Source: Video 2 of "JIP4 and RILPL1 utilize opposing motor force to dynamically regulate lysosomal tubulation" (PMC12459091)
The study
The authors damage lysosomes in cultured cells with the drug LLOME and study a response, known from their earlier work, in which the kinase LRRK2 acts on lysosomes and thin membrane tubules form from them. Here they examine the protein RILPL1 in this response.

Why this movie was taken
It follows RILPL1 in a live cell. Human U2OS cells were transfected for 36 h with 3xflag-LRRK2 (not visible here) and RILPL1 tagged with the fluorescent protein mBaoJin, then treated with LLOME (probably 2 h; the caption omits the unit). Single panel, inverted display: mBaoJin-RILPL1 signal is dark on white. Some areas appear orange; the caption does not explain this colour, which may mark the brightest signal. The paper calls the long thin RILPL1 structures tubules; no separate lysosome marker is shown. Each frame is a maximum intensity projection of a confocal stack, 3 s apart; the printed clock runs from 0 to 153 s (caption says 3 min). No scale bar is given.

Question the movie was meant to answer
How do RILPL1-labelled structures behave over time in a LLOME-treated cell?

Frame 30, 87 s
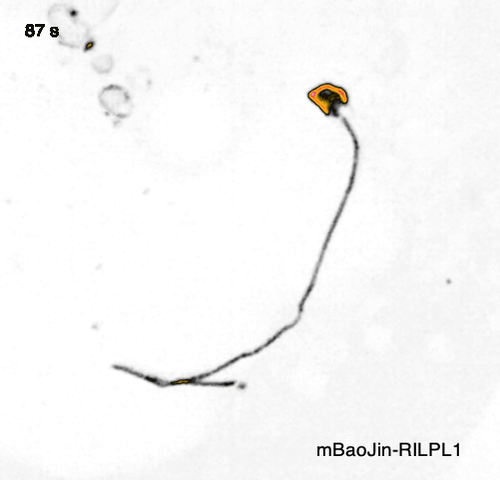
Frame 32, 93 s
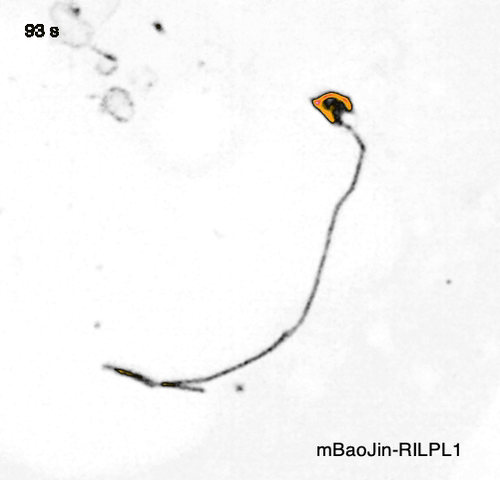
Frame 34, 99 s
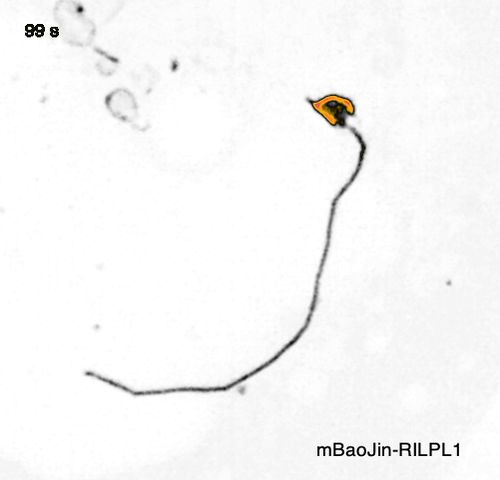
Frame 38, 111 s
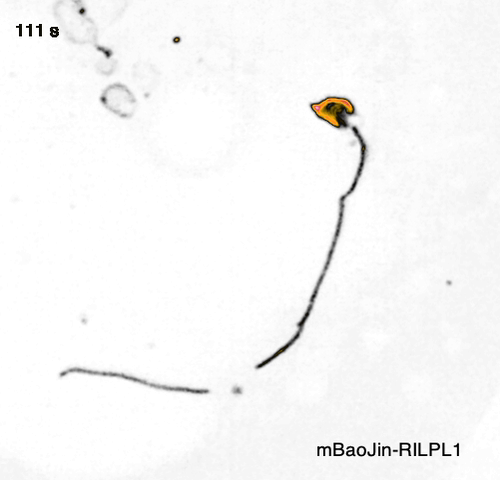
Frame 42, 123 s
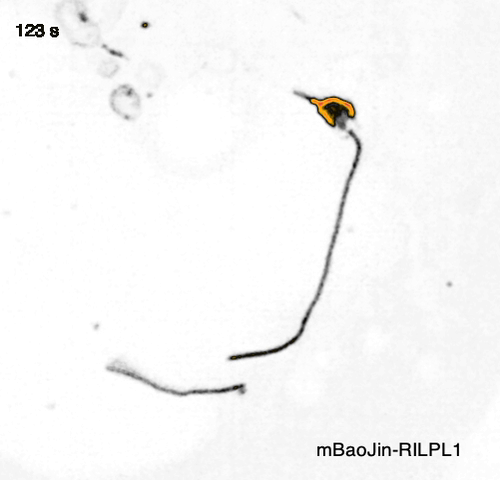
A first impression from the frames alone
A cut RILPL1 tubule stays active without its parent: it travels both ways, stretches, collapses and forks. Seen: after the gap at 72 s, the piece moves outward and back (about 102-123 s), lengthens with its ends moving apart (126-141 s), then loses much of its length (147-153 s) as prongs form at its rear and one becomes an arm. Inference: the piece carries adaptors and motors of opposing polarity and behaves as a small autonomous organelle, perhaps a transport carrier, and not as inert debris. The one-ended collapse paired with arm growth at the other end suggests a closed membrane tube passing its material from one pulled end to the other. Motors, microtubules and cargo are not labelled.

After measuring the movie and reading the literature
Cut lysosome tubule keeps moving, shrinks and forks
In one cell, a thin membrane tube that has broken off a damaged lysosome keeps moving in both directions, then quickly shortens into a brighter piece that sprouts a side arm; the same paper's other movies show broken-off tubes, labelled with a different protein, that also move and change shape.

Damaged lysosomes can put out thin tubules, with help from the kinase LRRK2, and these can break off. The first reader saw one broken RILPL1 tubule stay active. That is right for this one fragment (1 of 1); no second RILPL1 movie exists. The cause cannot be tested here: no microtubule, motor or membrane label, no drug, no 3D stacks.

The break is less clean than described. Two free ends show at 72-75 s, but the pieces then overlie each other and part for good only at 105 s. After that the free piece moves outward and returns. It lengthens by about 12%, a weak effect with one of four frames close to the earlier scatter. Then its outer end recedes in four fast steps, and the longest path falls from 177 to 97 pixels in 12 s. At the rear a knob becomes two prongs and one grows into an arm, in three frames before the movie ends.

Label is not lost: summed signal goes from 401 to 461. This speaks against shedding and makes tilting in depth unlikely. It does not prove strict conservation, because the signal jumps 19% in one frame while length falls only 8%, and a fixed spot adds 25-30 units. Folding remains possible.

Ordinary tip steps are alike before and after the cut, but the fast inward run has no match before it. I read it as a tube held at several points that shortens when the outer hold fails. Opposing motors are inferred from the paper's data on RILPL1 and dynactin, JIP4 and nocodazole.

Free tubules that move and change shape appear in 3 of 4 other movies, all with JIP4, and forked or V-shaped pieces in 2 of 4. In Video 6 one piece shrinks from 62 to 29 pixels at near-constant signal (636 to 686), though total tracked signal falls and piece identity is assumed. An arm fed by a collapse is shown in 0 of 4.

The paper reports that such tubules break off and travel on microtubules, and Fig. 8E prints similar shapes without comment. It cites this movie as like JIP4 tubules. I found no free-piece measurement or remark on forking. Opposing motors shaping tubular carriers is established elsewhere, and two close papers by the authors could not be read. The sight is real and the general conclusion ordinary; the measured shortening and the fork are the small remainder.

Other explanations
1. Folding or curling on itself. For: keeps signal and raises brightness; prongs could be loops; the unexplained signal rise fits overlap. Against: the shaft stays thin and the tip recedes smoothly. 20%, not excluded.
2. Tilting in depth. Against: in a maximum projection tilt shortens a tube without raising its summed signal. About 5%; no 3D data to settle it.
3. Hidden tether to the inner tubule. For: overlap until 102 s, and the new arm points at the inner tubule's bend at 153 s. Against: clear gap from 105 s. About 10%.
4. Passive carriage by moving microtubules or flow. For: no track or motor labelled. Against: the spot beside the cut stays put while the ends move. About 15% as a contributor.
5. The arm is a different small tubule passing or fusing. About 15%; three frames cannot exclude it.
6. Bleaching, drift or splicing. Against: no signal loss, no repeated frames. Under 3%.
Rivals 3-5 can hold together with the main explanation.

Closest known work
PMC12459091 (source, opened): nearest. Free JIP4 tubules move on microtubules, and Fig. 8E/Video 6 show the same kinds of shape change without comment. Left as new: length and signal of a free RILPL1 piece as it shortens, and its fork.
PMC11188082 (preprint, opened, passages only): same statements on sorted tubules.
PMC4021352 (opened, passages only): opposing motors set motility and shape of tubular ER-to-Golgi carriers, and longitudinal tension is proposed to aid fission; different membrane, no single-fragment collapse in the passages read.
PMC10662051 (not opened; abstract): vesicles with purified dynein and kinesin reverse direction; in vitro, no tubule.
The authors' 2020 and 2022 papers, and a 1998 study of Golgi carriers that detach, extend and fork (recalled from memory), could not be read. They may already show this, so absence from print is not established.

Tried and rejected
Loss of label and bleaching rejected by the signal measure; tilt made unlikely by it. A clean one-step cut at 72 s rejected: pieces overlap until 102 s. Dropped from my first draft: that the cut changes nothing in the tip's motion. Ordinary steps match (median 6.0 and 6.4 px), but the final run of four fast inward steps has no match before the cut, where the one 39 px step (f20-21) is sideways and large inward steps are single. Also dropped: strict conservation of signal. One script failed and one returned nothing, replaced by a check. Frame 46 splits at one threshold, so two were used. Video 6 tracking loses faint pieces; only one step is used.

